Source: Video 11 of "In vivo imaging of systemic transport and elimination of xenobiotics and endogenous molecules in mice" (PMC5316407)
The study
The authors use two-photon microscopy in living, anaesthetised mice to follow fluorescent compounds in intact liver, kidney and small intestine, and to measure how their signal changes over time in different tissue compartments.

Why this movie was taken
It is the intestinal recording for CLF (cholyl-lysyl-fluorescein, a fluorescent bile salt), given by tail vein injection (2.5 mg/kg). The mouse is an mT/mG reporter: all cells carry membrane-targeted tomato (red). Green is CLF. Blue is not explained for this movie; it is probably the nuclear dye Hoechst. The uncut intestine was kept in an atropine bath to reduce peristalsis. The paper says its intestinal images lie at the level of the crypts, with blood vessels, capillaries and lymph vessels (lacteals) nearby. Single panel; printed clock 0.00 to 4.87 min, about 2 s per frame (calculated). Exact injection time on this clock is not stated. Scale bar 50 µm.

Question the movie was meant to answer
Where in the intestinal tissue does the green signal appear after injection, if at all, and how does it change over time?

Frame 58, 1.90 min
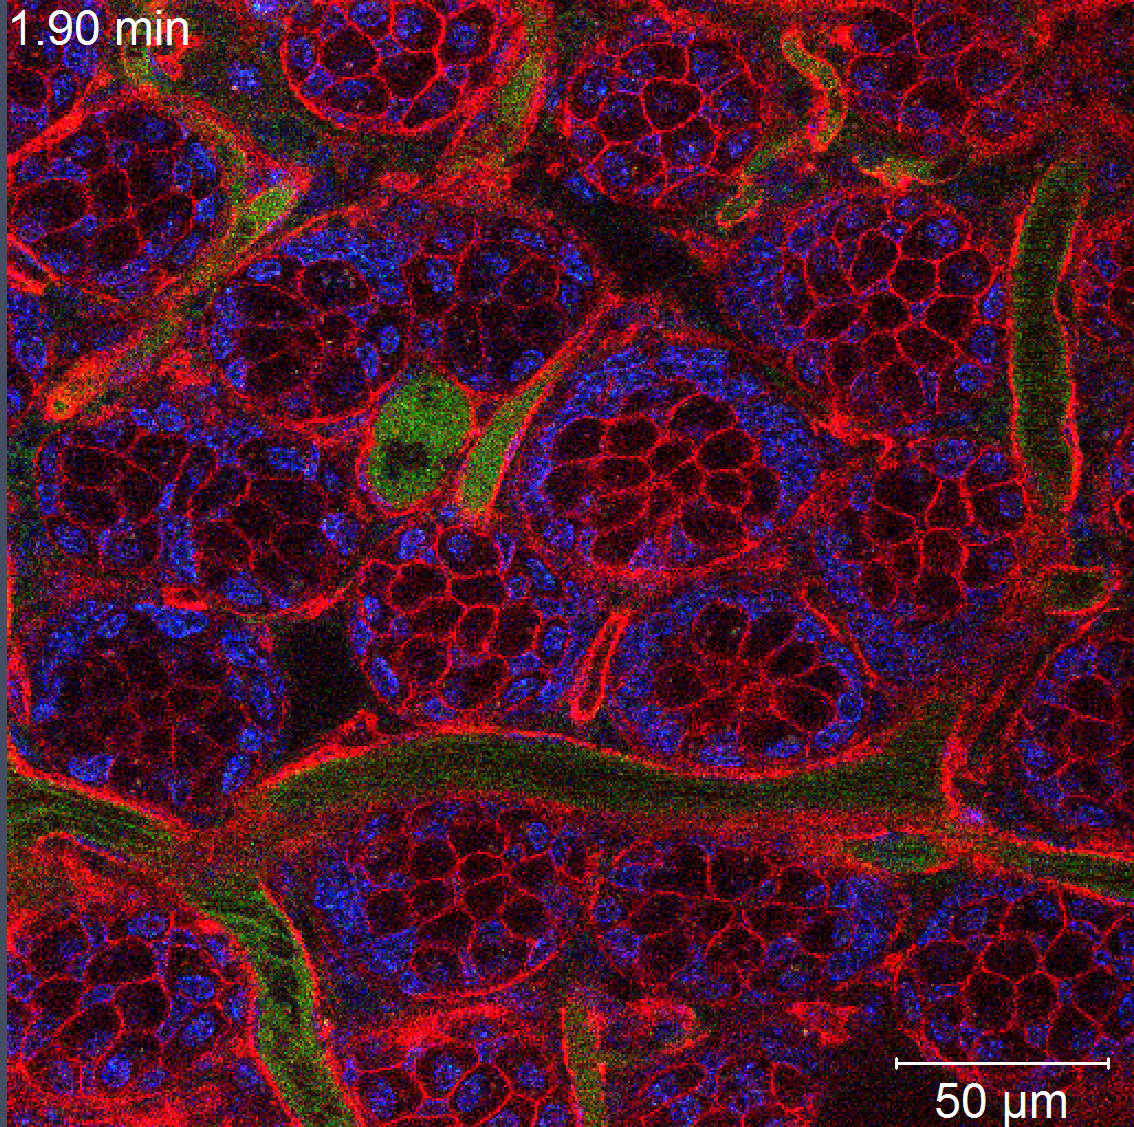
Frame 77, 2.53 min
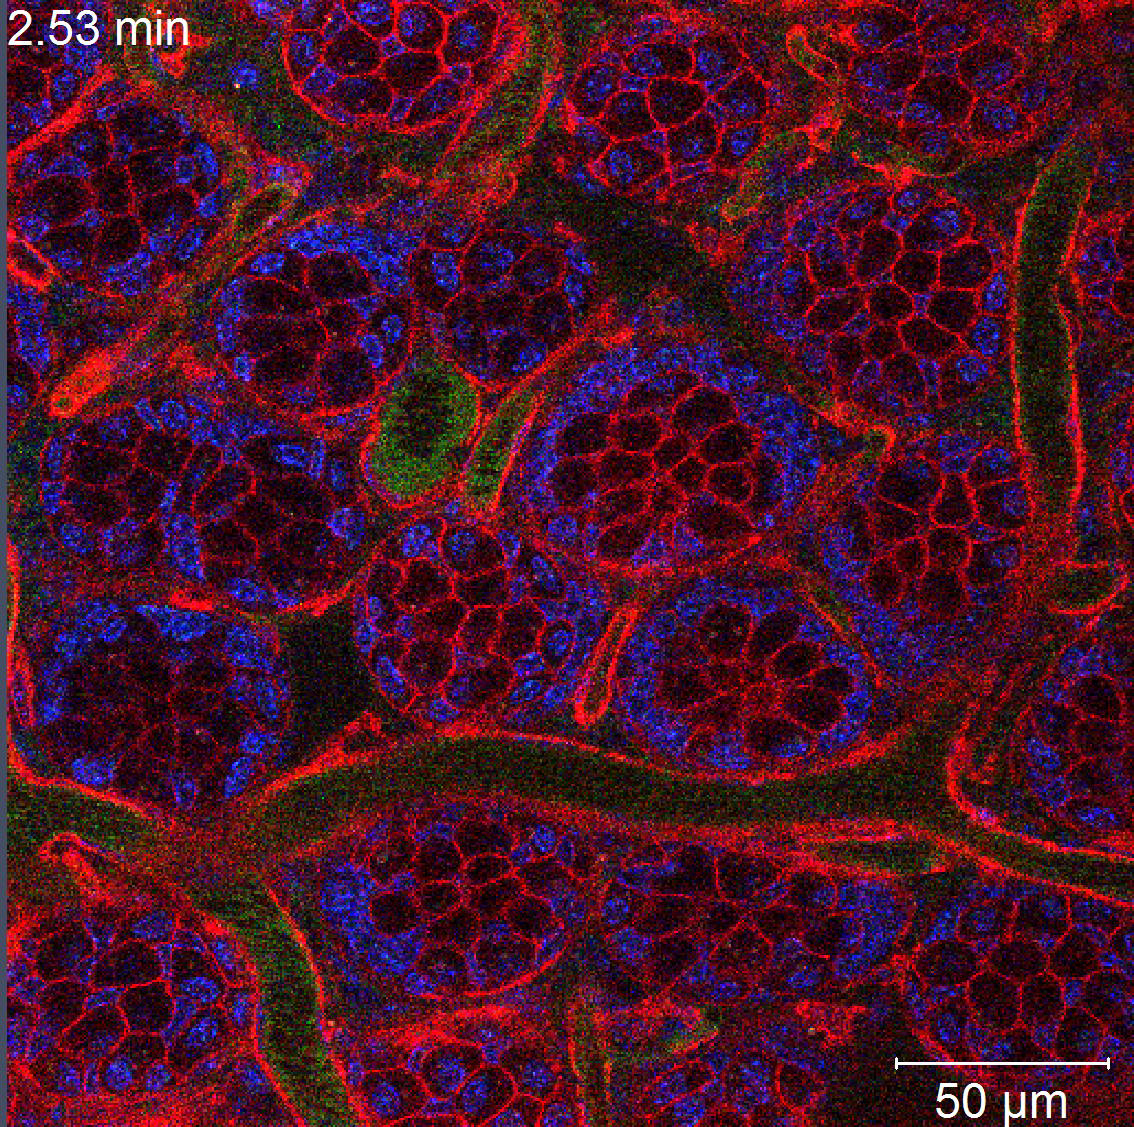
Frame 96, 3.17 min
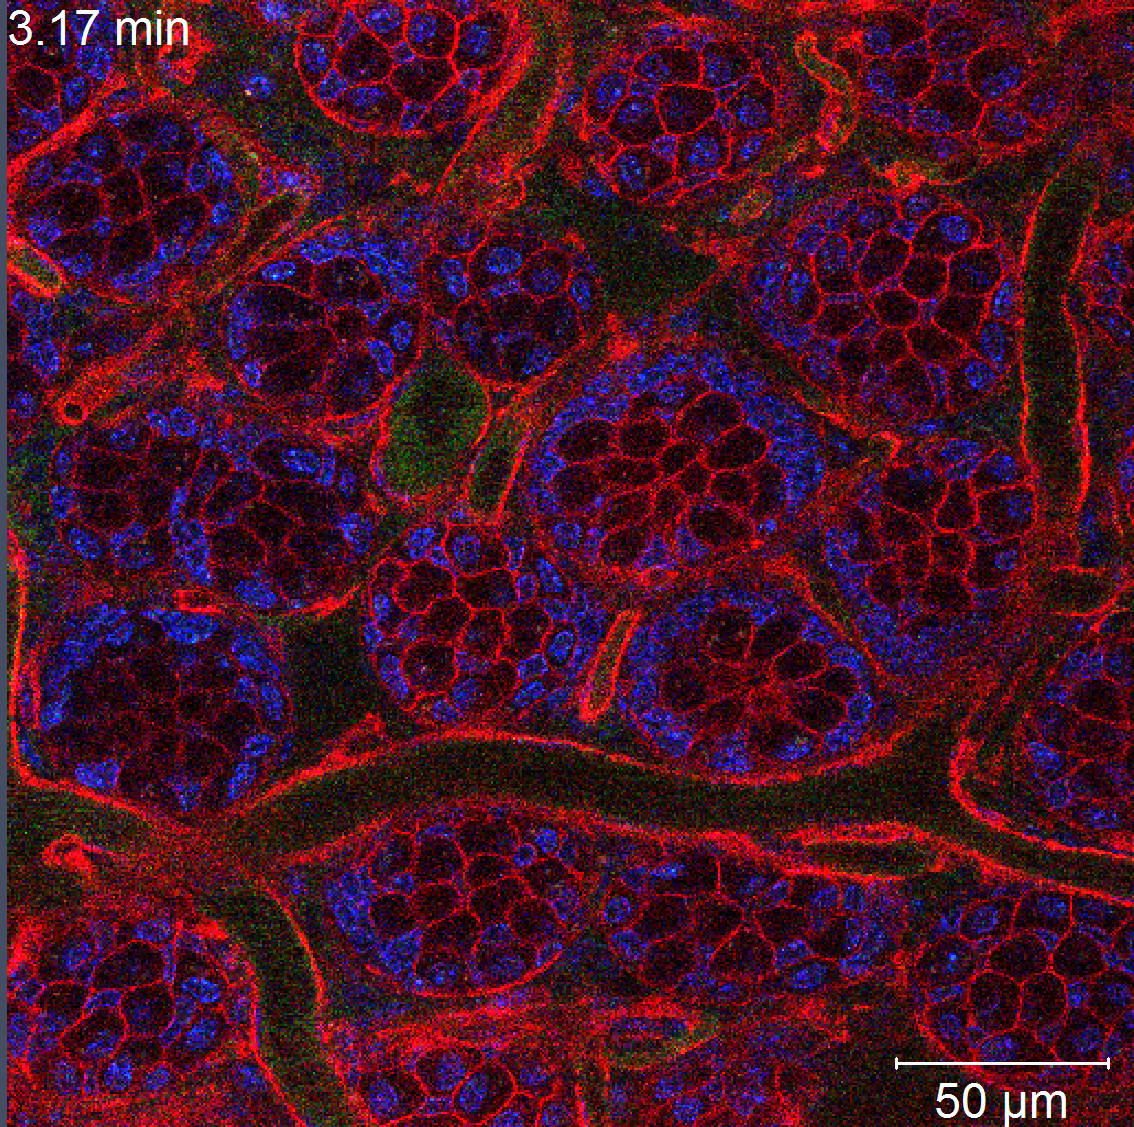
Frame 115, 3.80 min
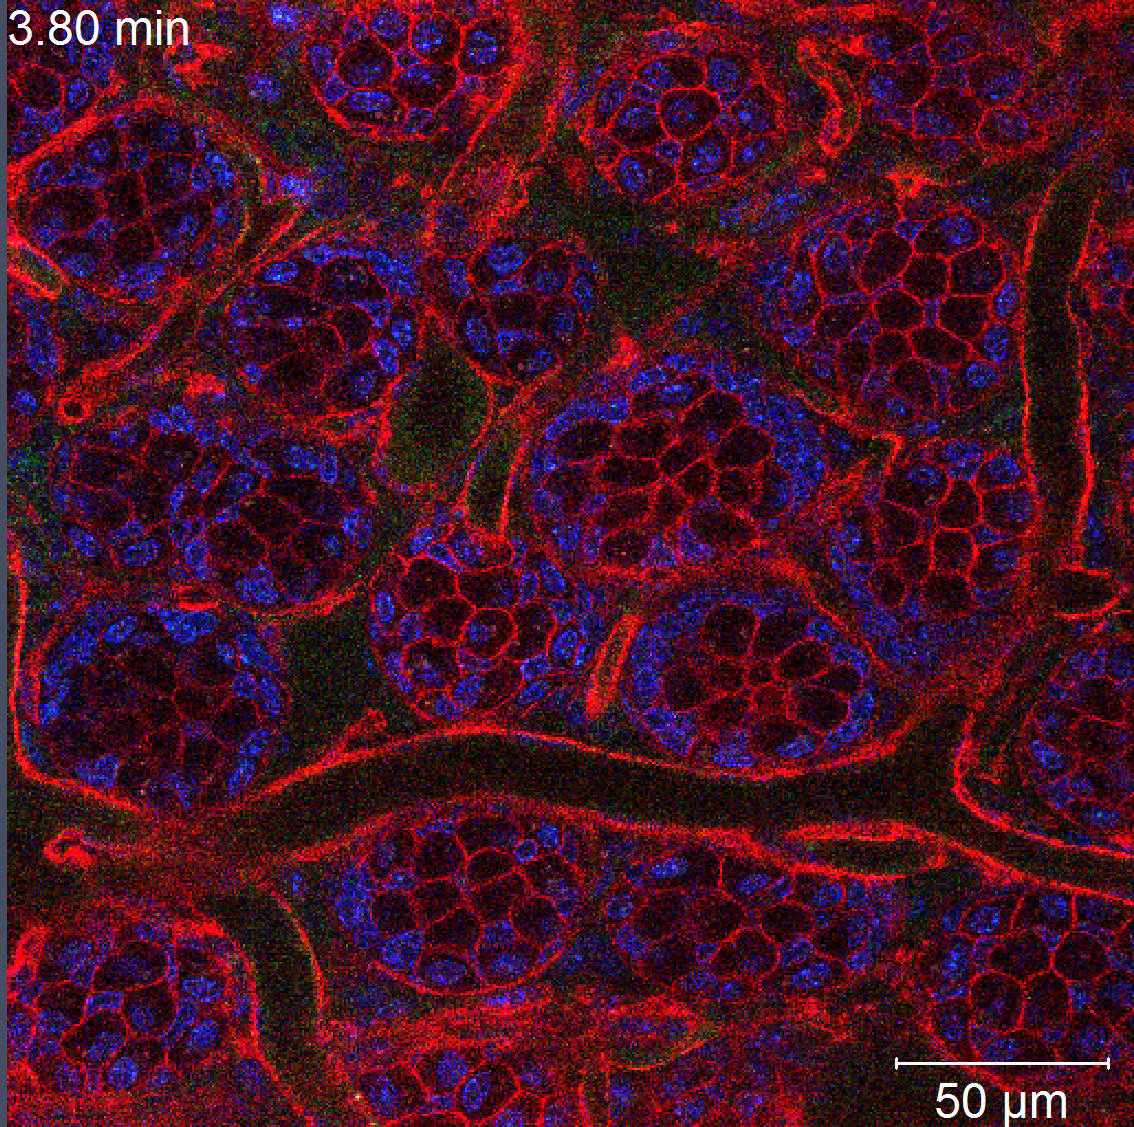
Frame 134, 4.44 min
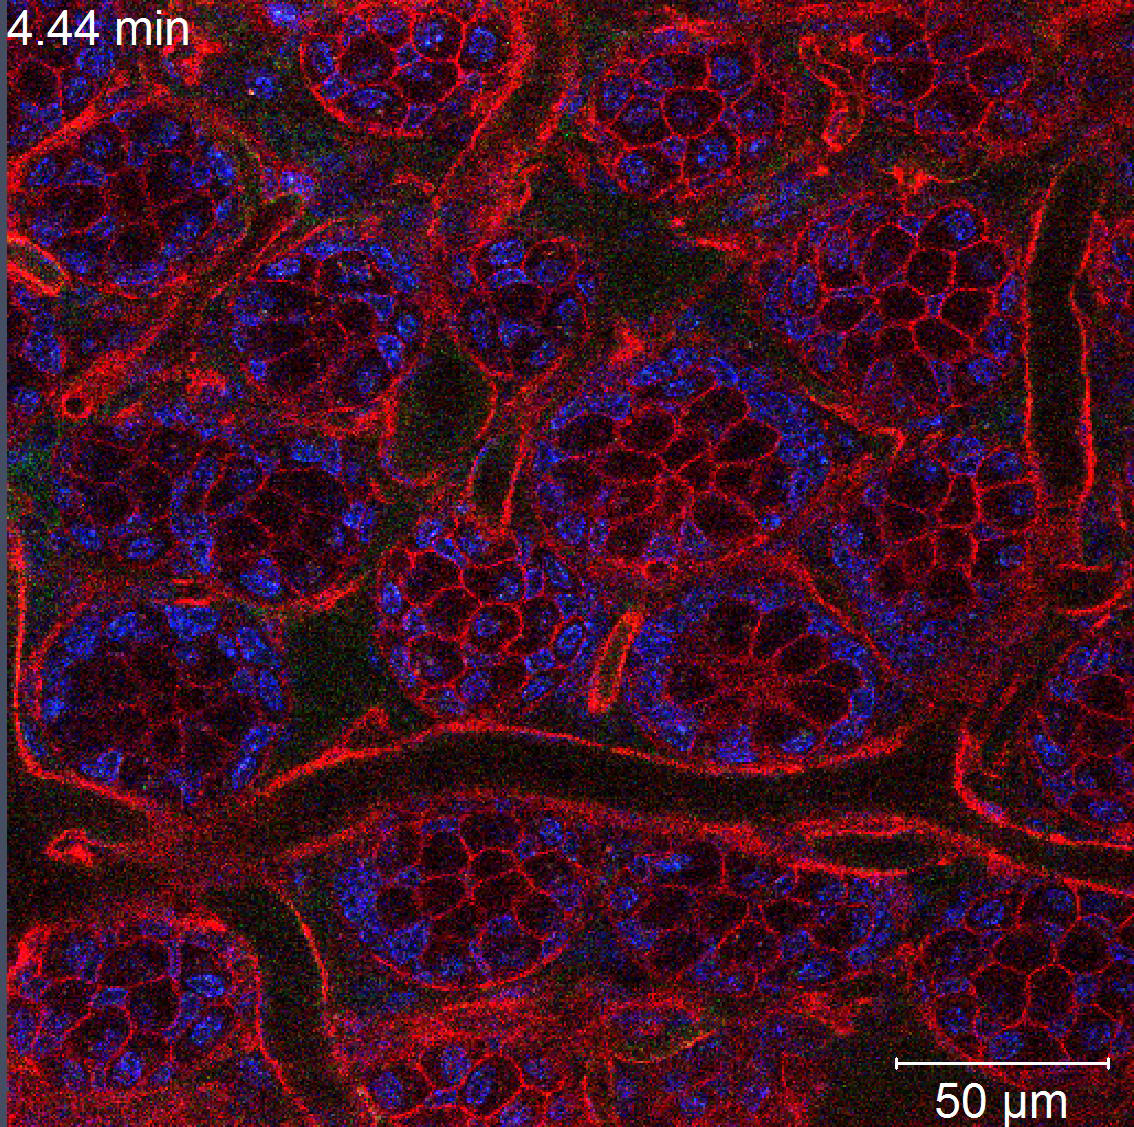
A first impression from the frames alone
Extravascular space fills late, outshines the vessel beside it and holds a plateau as plasma empties. CLF is absent from this space while the neighbouring vessel is at its brightest. The space then brightens slowly while that vessel fades, and at 4.87 min it is clearly brighter than the vessel lumen. It has concave sides moulded by the surrounding crypts, contains no nuclei and lacks a thick tomato wall, so it resembles a passive fluid reservoir or thin-walled initial lymphatic more than a blood vessel. The plateau persists while the other large space and the lamina propria fade, so drainage seems uneven over tens of micrometres. A local tissue pool could keep exposing crypt bases to a compound after plasma has cleared. That this is lymph is inference.

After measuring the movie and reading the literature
Gut lymph space outlasts blood; paper plotted it
After an injected fluorescent bile salt fades from the gut's blood vessels, a space between the crypts that filled about half a minute late ends brighter than the vessel beside it, a curve the authors already measured at this same spot and labelled lymph vessel.

No lymphatic marker, z-stack or second CLF mouse is available, so what the space is, and how dye gets in, cannot be tested here. What can be tested is its behaviour, and the first reader described most of it correctly.

A nucleus-free space wedged between crypts stays dark when the bile salt (CLF) floods the vessel beside it: 8.5 grey levels against 8.2 before dye, with the vessel at 69.5. It brightens about half a minute after dye arrives, passes the fading vessel at 3.30 min and ends at 20.2 against 10.2. By excess over baseline it outshines 4 of 5 vessel regions; a vessel that lost its dye late equals it.

The rise survives drift correction. Red light inside the space is steady and crypt cells do not brighten. All 3 of 3 large dark spaces measured here fill late, as do 3 of 3 in the dextran movie, where all end above both venule regions once drift is corrected; without correction, one of two did not.

The plateau is really a crest. It is flat for about a minute and turns down in the last 40 s, and the paper's longer plot shows it falling by about half. Uneven drainage between spaces is only suggestive, because the faster one changes shape as the field drifts.

The likeliest explanation is ordinary physiology: capillaries leak dye, a thin-walled lymphatic collects it, and plasma empties first. A delayed, slow-exchange curve fits well with any of five reference regions. Two measurements do not help this reading: dextran shows almost no delay, and tissue between crypts rose late in only 1 of 4 regions, so the passage through tissue was not seen.

The authors already had the result. Fig. 9b circles this exact space as lymph vessel and Fig. 9d plots its late rise above blood. What remains is a query. They call the barrier "virtually impermeable" to CLF, yet fitted entry rates for CLF (0.17-0.62 per min, depending on space and reference vessel) touch those for dextran (0.46 and 1.5). CLF may look excluded mainly because plasma clears it so fast. One mouse per tracer and clipped 8-bit video make this a lead only. Both tracers injected together in a lymphatic reporter mouse, with locked focus, would settle it.

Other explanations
1. Loose interstitial pocket, not lymphatic: about 25%. For: one nearby cleft also ends raised (+7.7). Against: three of four tissue regions do not, and in dextran the lamina propria ends at 41.5 against 76-172 in the spaces. Small tissue regions include nuclei and shift with drift, so this is not decisive.
2. Focal drift as sole cause of the rise: under 5%. For: the field moves and the upper space changes shape. Against: parts of the space rise together, red inside is steady, crypt cells do not rise. Drift as the cause of the unequal late falls: about 50%.
3. Late-perfused blood vessel: about 3%. Against: the late-filling oval vessel jumps from 11.8 to 70.2 within about 10 s, whereas this space creeps up over two minutes. A vessel just above or below cannot be ruled out without a z-stack.
4. Out-of-focus or bleed-through light: about 1%. Against: 8.5 against 8.2 at vessel peak.
5. Active transport or trapping: about 10%. For: low fitted loss, and a lag longer than for dextran. Against: dextran, not a bile salt, also fills and persists.

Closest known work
PMC5316407 (source, opened) is the nearest: same space, same delayed rise and crossing, same lymph label. Left as new: only the measured lag, the same behaviour in 3 of 3 spaces, and a query about the word "impermeable".
PMC5341010 (opened): editorial on the source; repeats that capillary-to-lymph transfer can be studied, no new data.
PMC8341626 (opened): injected tracers fill interstitial fluid of marrow (from blood) and lymph node (from lymph); same passive principle, no gut bile salt.
PMC6987427 (opened): review; net filtration from gut capillaries is balanced by lymphatic removal; same mechanism, no such imaging.
PMC11579514 (search abstract only, not opened): another fluorescent bile acid, in liver and kidney.

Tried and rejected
- Drift as cause of the rise: rejected.
- Spill-over from the vessel: rejected, no rise at its peak.
- A front from the vessel wall: not seen.
- Long plateau: dropped; the last 40 s turn down and Fig. 9d falls later.
- "Brighter than blood everywhere": dropped; 4 of 5 vessel regions by excess.
- "As bright as the surrounding clefts" (by eye): dropped; only 1 of 4 tissue regions ends raised.
- "Twofold to fourfold slower than dextran": widened, because rates change with the reference vessel.
- A lower-right region in a check included scale-bar text; replaced by clean regions in a check.
- Dextran frames 1 and 11 registered badly (shifts of 60-90 px); their uncorrected baselines are in a check.
- Saturation: at most 0.05% (CLF vessel), about 1-3% (dextran venule).
- Searches for CLF or small-tracer filling of gut lymph gave no other direct match. A check stopped for lack of memory; its dextran part was rerun in a check.

